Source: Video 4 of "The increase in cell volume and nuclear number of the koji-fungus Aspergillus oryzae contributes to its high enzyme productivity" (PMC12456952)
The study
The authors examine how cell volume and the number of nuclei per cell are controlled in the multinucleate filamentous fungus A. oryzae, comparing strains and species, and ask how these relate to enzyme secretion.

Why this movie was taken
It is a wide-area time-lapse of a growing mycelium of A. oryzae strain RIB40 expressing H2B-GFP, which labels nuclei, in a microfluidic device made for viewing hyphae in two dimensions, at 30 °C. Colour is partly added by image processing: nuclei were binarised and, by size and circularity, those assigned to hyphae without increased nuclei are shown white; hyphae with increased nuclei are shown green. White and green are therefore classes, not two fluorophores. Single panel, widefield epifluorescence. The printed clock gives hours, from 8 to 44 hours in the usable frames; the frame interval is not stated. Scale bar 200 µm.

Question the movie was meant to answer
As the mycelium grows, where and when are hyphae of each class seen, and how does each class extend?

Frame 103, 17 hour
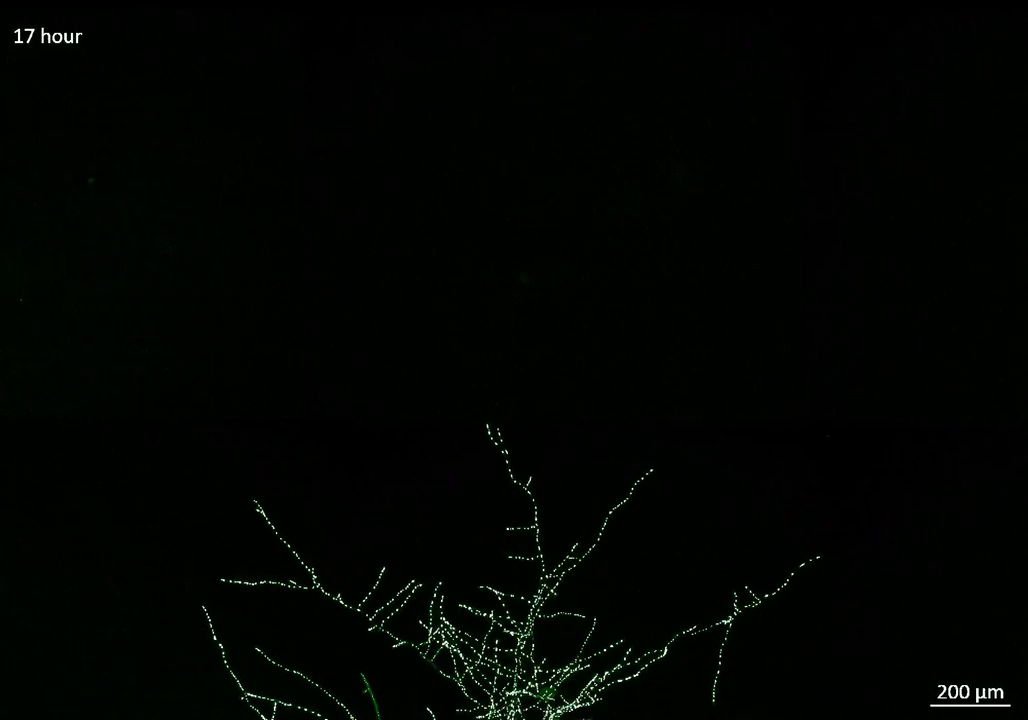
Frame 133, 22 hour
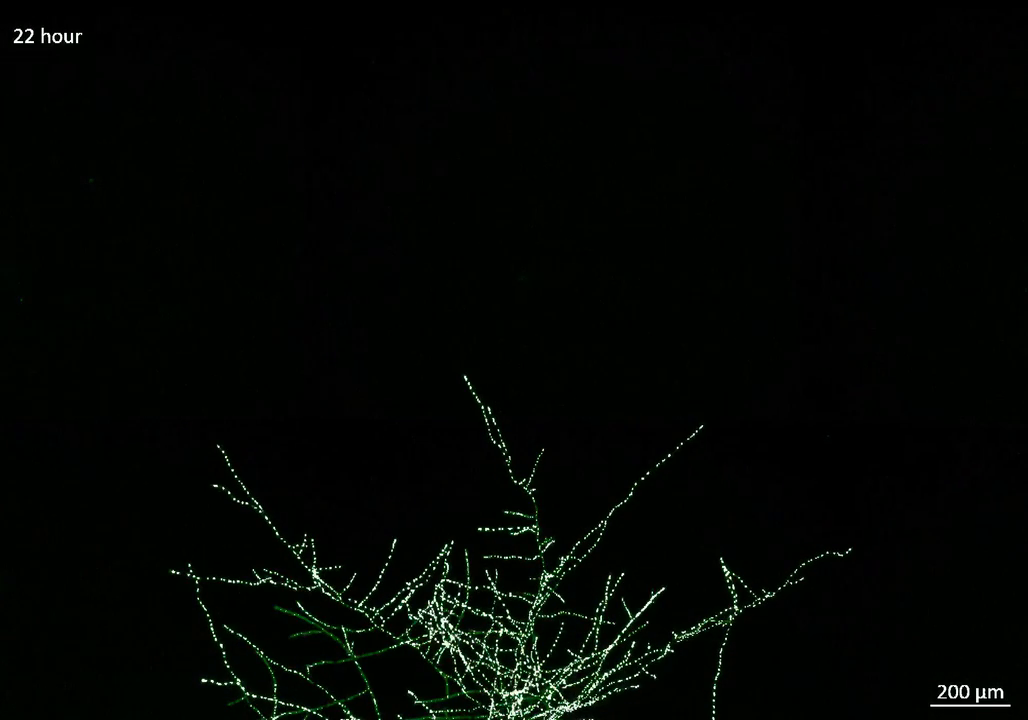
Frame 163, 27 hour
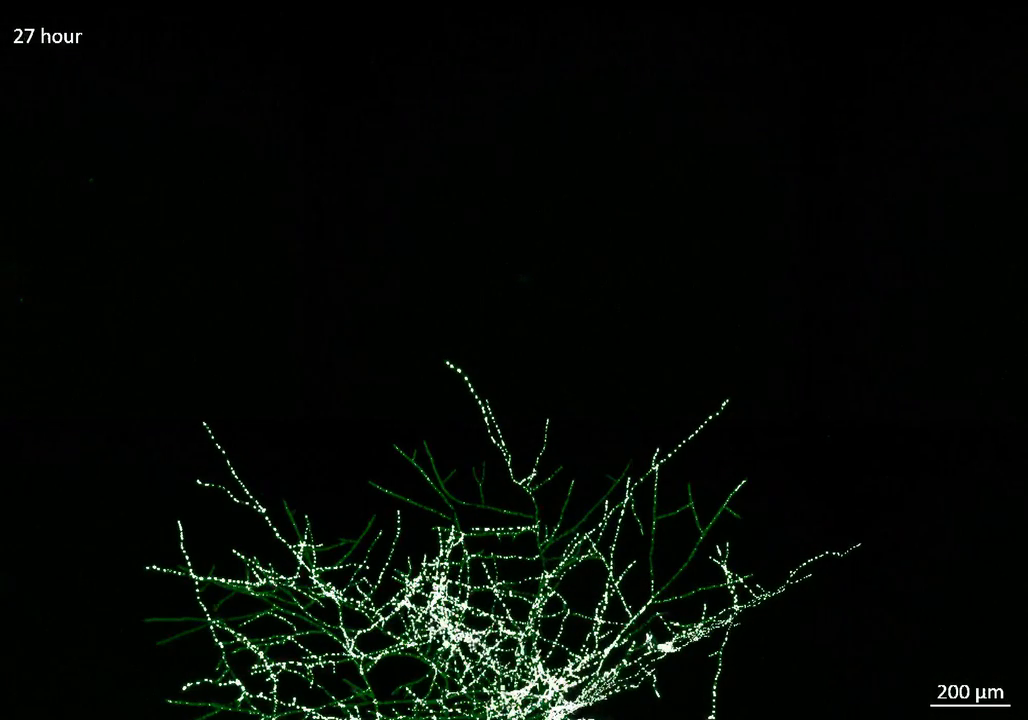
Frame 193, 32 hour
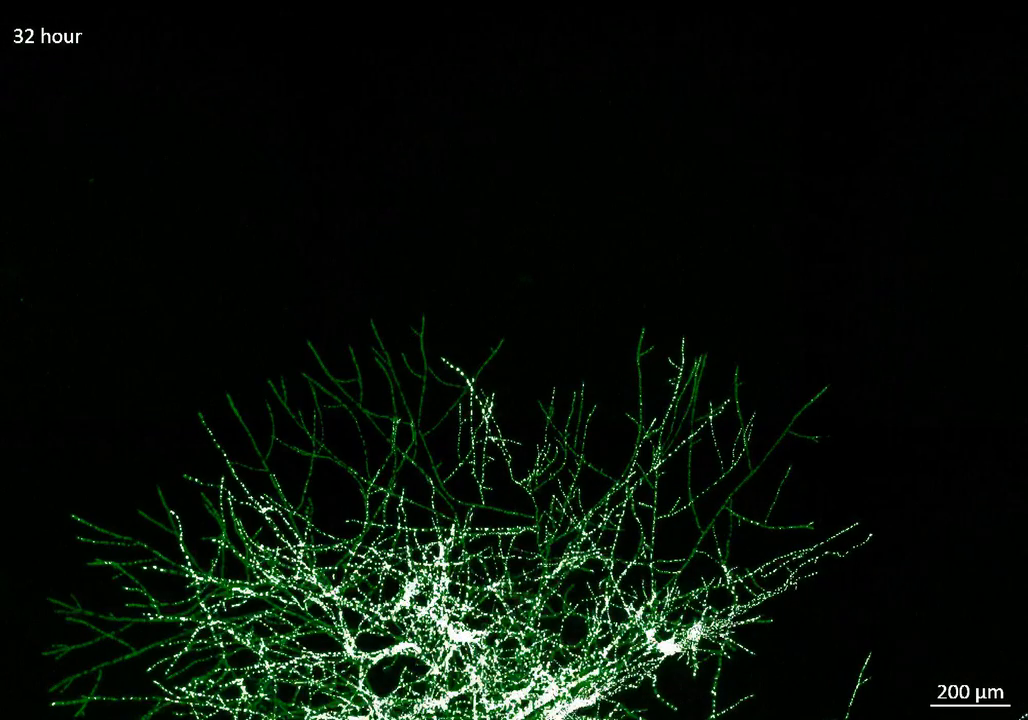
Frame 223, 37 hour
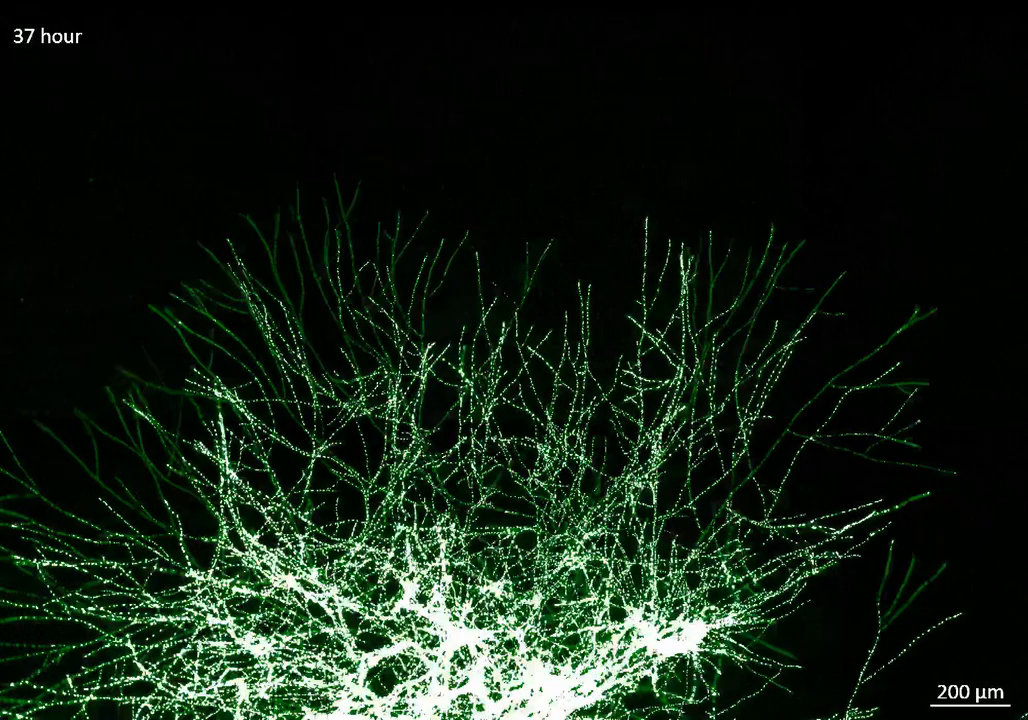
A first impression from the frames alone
Founding leaders stop for good with open ground ahead while hyphae behind overtake them. Seen: the central, right and left leaders slow after about 23-24 h and barely move from about 27 h, although no hyphae lie ahead of them. Increased-nuclei tips from behind draw level around 30 h and pass by 31-32 h at 60-70 µm per hour through the same ground. Inference: general nutrient exhaustion or a device barrier cannot easily explain it. Loss of vesicle or cytoplasm supply to other apices, septal closure, or ageing of the tip compartment are candidates. Several leaders stall within a few hours of each other, which hints at a shared cause.

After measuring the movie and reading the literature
Founding fungal threads stall; some later restart
In one koji-fungus colony, all four leading threads that were followed slowed to a few micrometres per hour with empty ground ahead and were passed by younger threads, but two of the four later crept forward again, so the stop is not always final and its cause is untested.

What cannot be shown comes first: this is one colony, with four main leaders, hourly images and no marker for vesicles, septa or flow. The cause of the stall is untested, and no other movie can test whether it repeats.

The stall itself is real. All 4 of 4 leaders fall to 5 µm/h or less in at least one hour, with open ground ahead. The central and right hyphae begin at 70-80 µm/h at 8-10 h, drop to roughly 20-40 by 13-15 h, and drop again at about 24 h to 4-11 and then near zero. The left leader reaches about 4 µm/h by 28-31 h; the far-right one makes 1-8 µm/h over 21-30 h. Two further outer thin tips also near-halt, one as late as 29-31 h, while a lateral on the central stem never does. So 6 of 7 thin tips examined stall, and the timing is loosely grouped rather than synchronous. Nuclei behind the tips stay fixed and sharp, which argues against drift or focus loss.

'For good' is too strong. The central tip makes no net advance to 35 h and the right tip stays put to about 34 h. But 2 of 4 leaders, left and far right, resume at about 8-12 µm/h from 30-31 h. The reader's own refutation test, resumed growth, is thus met for half.

The ground was fit for growth: four green tips made 47-76 µm/h over 27-33 h, and one white, beaded branch made 60-69 µm/h just beyond the stalled right tip. Thinness alone is therefore an incomplete answer. I lean, at about 0.4, to growth supply passing to newer apices. Against this: the first slowing precedes visible green hyphae, the restarts come just as green growth is heaviest, and at the far-left tip the stall is not later than its overtaking branches. A transient condition affecting old tips is a close rival.

The paper states the overtaking for this movie and credits it to faster thick hyphae. Figure 2E skips the stall and Figure 2G plots only maximum rates. The nearest other paper I opened describes uneven growth and septal plugging in A. oryzae leaders, not arrest and restart. What is left as new is modest: a measured pause in 4 of 4 leaders, reversible in 2. The left tip's greener restart is a single case, and the far-right restart does not share it.

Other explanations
1. A transient condition (medium flow, nutrient, oxygen, light dose) to which old tips are sensitive. For: loose grouping of stalls and restarts, includes FR; medium is pumped through the device. Against: green tips and Clat keep growing, and FL stalls hours later. Untested. About 0.3.
2. Ageing, septal plugging or damage of the leader's apical compartment. For: C and R stay stopped as long as seen; C's nuclei remain in place. Against: L, L2, FR restart; septa not visible. About 0.15.
3. Thin hyphae are simply slower (the paper's reading). For: Fig 2G and faster green tips. Against as full explanation: founders themselves did about 75 µm/h at 8-10 h, and one white late branch did 60-69 µm/h. It explains the overtaking, not the near-zero speed. About 0.1.
4. Barrier, focus loss, drift or display artefact. Against: other hyphae pass the same places, stalled nuclei stay sharp and fixed, thresholds agree. About 0.05. Unprocessed images were not available.

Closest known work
NEAREST: PMC12456952 (source, opened): same movie, overtaking stated; left as new are the speed course, near-halt in 4 of 4 leaders and restart in 2 of 4.
PMC6972715 (opened at passages): A. oryzae leading hyphae are heterogeneous, plugging depends on environment, low-activity hyphae grow more slowly; speed differences, not arrest and restart of founders.
PMC7275602 (opened at passages): A. oryzae hyphae widen and gain nuclei over 24-72 h, and growth 'did not slow down at 72 h'; no founder-tip tracking found.
PMC5519613 and PMC12069525 (opened at passages): tips of A. niger and T. reesei can stop after laser injury behind them; induced, not spontaneous.
PMC10213032 and PMC7035296 (opened at passages): Podospora network growth phases; no founder arrest in the passages read.
PMC7138781, PMC10846696: abstracts only. Older non-open literature on hyphal ageing and apical dominance was not reachable.

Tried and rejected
Automatic trackers of checks jumped between branches (C, L); their founder values are not used; green G1-G4 are kept after overlay check. Contaminated by crossing hyphae and not used: R after 30 h, FL after 31 h, L after 34 h, L2 after 33 h, Clat after about 31 h, t1 after 32 h. Drift, barrier, threshold choice rejected. Videos 2, 3, 5 viewed only as still sheets: Videos 2 and 3 show thick branches forming behind thin hyphae whose tips are out of view; in Video 5 a lone thin hypha keeps extending between 120 and 480 min, under other conditions. The strong wordings 'near-synchronous' and 'stop for good' were tried and dropped.

